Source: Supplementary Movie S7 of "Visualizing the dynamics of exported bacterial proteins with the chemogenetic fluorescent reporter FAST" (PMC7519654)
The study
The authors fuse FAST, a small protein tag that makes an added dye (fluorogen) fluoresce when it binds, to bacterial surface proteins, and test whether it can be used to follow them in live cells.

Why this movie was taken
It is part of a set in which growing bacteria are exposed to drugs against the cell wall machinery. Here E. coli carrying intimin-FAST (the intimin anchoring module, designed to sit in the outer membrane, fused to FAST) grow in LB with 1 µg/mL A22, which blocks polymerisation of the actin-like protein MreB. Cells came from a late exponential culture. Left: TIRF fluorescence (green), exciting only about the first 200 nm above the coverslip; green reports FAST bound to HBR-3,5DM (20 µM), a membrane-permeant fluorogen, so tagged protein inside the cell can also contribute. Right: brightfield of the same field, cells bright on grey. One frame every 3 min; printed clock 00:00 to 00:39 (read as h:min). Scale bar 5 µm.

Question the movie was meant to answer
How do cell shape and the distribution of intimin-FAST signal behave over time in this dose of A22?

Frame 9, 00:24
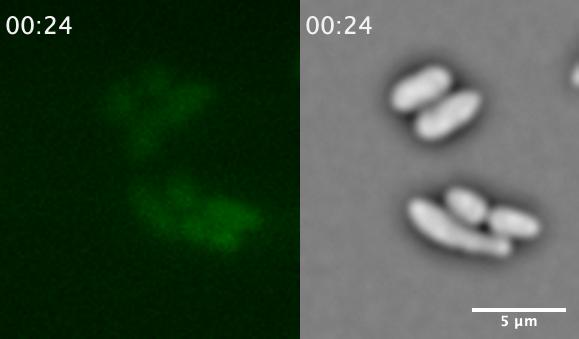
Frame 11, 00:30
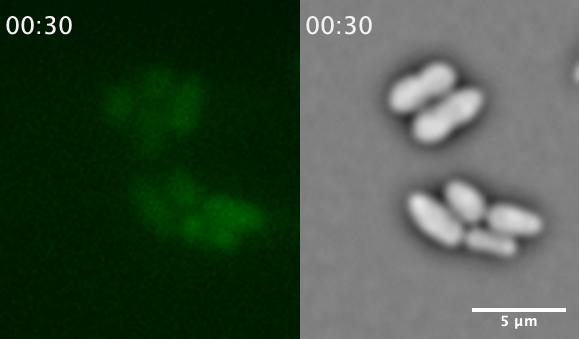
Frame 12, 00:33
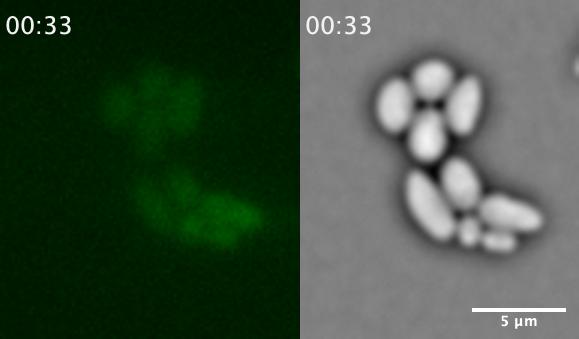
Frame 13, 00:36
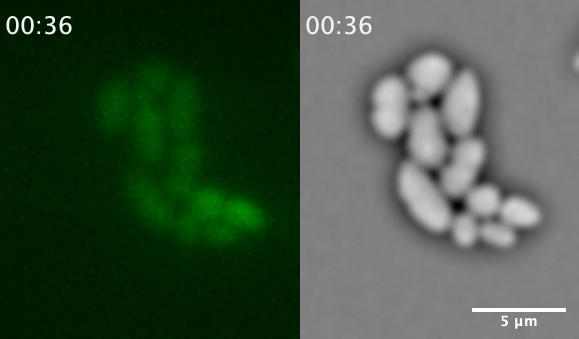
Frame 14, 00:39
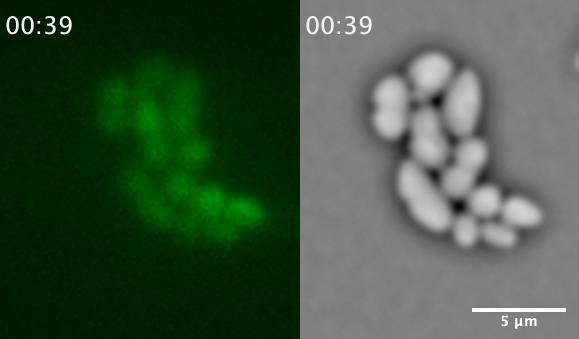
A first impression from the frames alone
The much smaller slim daughter divides first, while its far bulkier sister stays undivided. Frames: the curved cell leaves a stout daughter (about 3.5 by 1.3 µm) and a slim one (about 2.7 by 0.75 µm). If both are round in section, the notes' sizes give a volume ratio of roughly 4 to 1. The slim cell is already two cells at 00:33, yet the stout one shows only a shallow off-centre notch by 00:39. Known: E. coli division is normally well described by added size, so the larger sister should usually divide sooner. Inference: division here may follow something other than volume, such as a ring already placed in the mother at the narrow end, or easier ring closure over a small girth. Widening under A22 could then delay the septum in the stout half. The two sisters share birth, drug and clock, so the ordering survives the timing fault between the panels.

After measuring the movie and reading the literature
Slim bacterial sister divides before its stout sister
In one pair of E. coli sisters growing with a drug that disturbs cell shape, the slim sister split in two while its two-to-five-times larger sister (by visible area) had only a shallow notch, but no other pair in the movie shows this clearly and the cause was not tested.

The tests that would give a cause cannot be run: no FtsZ, DNA or 3D view exists, and no other strongly unequal pair was found. The one test of girth that could be run in this movie did not support it. What stands is one event.

A tapering E. coli cell in A22 separates over brightfield frames 9-11 into a stout daughter, 3.4 by 1.3 µm, and a slim one about 0.6 µm wide. By frame 12 the slim daughter is two cells and remains so. The stout one is still single at frame 14, with a waist of 0.87-0.93 of its flanks. Its bulk advantage is real but loosely measured: 2.1-5.1 by area, 3.0-6.3 by summed brightfield. TIRF signal makes a tilted slim cell unlikely. Growth in the brightfield stalls and jumps and the panels disagree in time, so order can be used but minutes cannot, and stout's undivided period may be short.

Is division free of volume here? One pair cannot say. The adder expectation is that the larger sibling divides younger (PMC5895768). Of four pairs born during the movie, two follow it, one is undecided and this one breaks it. One older near-tied pair is slightly smaller-first.

Girth is the obvious idea, because A22-widened E. coli divide more slowly (PMC7576201), and broad mecillinam cells in S5 close slowly. Yet in this colony width did not predict waist in seven cells, and two cells wider than the stout sister constricted further than she did. Girth alone therefore does not explain her delay.

A site already laid down in the mother's narrow arm fits somewhat better: the second split comes after little measured growth, and the authors report that this plasmid backbone lengthens cells (Fig. S4), which makes multi-site mothers plausible. But the waist seen before birth lies 0.64-0.85 µm from the axis end and the later split 1.17-1.28 µm, so the site is not demonstrated. Chance or uneven chromosomes remain nearly as likely.

S4, S5, S6 and S8 offer no comparable pair; the S6 pair is equal and divides together. The paper's text, Fig. 5 and supplement do not mention division order. The result is a correctly read single event, of a kind that known work on width and on retained division sites makes unsurprising, with its cause untested.

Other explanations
1. Girth: the widened stout sister assembles or closes its ring more slowly. For: PMC7576201, A22-treated cells, under 20 min at 0.8 µm to 93 min at 2.8 µm; broad S5 cells take about 15 frames from notch to separation against about 3 in slimmer S6 cells, though dose and cell state differ. Against, from this movie: among the 7 non-slim cells of frame 12, width does not significantly predict waist at frame 14 (Spearman 0.00, 0.54, 0.43 at three thresholds, p 0.22-1.0, n = 7). Two cells wider than stout (1.47 and 1.51 against 1.39 µm) are more deeply waisted (0.63 and 0.84 against 0.93). So stout's girth alone cannot explain its delay. About 0.25.
2. Ordinary scatter, unequal chromosome content, or a short observed window. For: n = 1; stout has started to notch; the source paper cites uneven chromosome segregation under A22; brightfield time is unreliable. Against: large size contrast. About 0.28.
3. Slim cell tilted or defocused, hiding volume. Against: two bodies persist through frame 14 and TIRF over them is similar to stout (frame 12: 39-44 against 30-33; frame 14: 40-56 against 51-53), but TIRF panel timing is uncertain and this dye can report internal protein. No 3D view. About 0.05.
4. Panel or splice fault creates the order: both sisters are in one brightfield image. About 0.02.

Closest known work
Nearest: PMC7576201 (opened). Same: A22-treated E. coli, width against division time, local necks speed division. Differs: imposed width, 12 µM A22, populations; no unequal-width sisters in passages read. Left as new here: a single sister pair of unequal girth in which the slim one goes first.
PMC5895768 (opened): adder expectation that the larger sibling divides at a younger age; treats length as volume at constant diameter.
PMC5061873 (opened): filaments retain potential septation sites; FtsZ depletion, not A22.
PMC5345879 (opened): unequal-length daughters in a division-site mutant both keep dividing; their order not in passages read.
PMC6478688 (opened): outlying sibling cycle times in E. coli, not tied to width.

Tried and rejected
Girth as main cause (my first reading): lowered after the 7-cell test went against it. 'Larger-first' exception claim: my earlier '3 of 3 other pairs' was too strong; the upper-right pair's waist is only 0.95-0.98 at frame 14, so 2 larger-first and 1 undecided, and an older near-tie is slightly smaller-first. Upper-group sister identities rest on position across the frame 11-12 jump. Pre-birth septum: waist found but does not map to the split. TIRF as independent clock: dip too weak. Tilt: disfavoured. Exact 4 to 1 ratio: threshold-dependent.

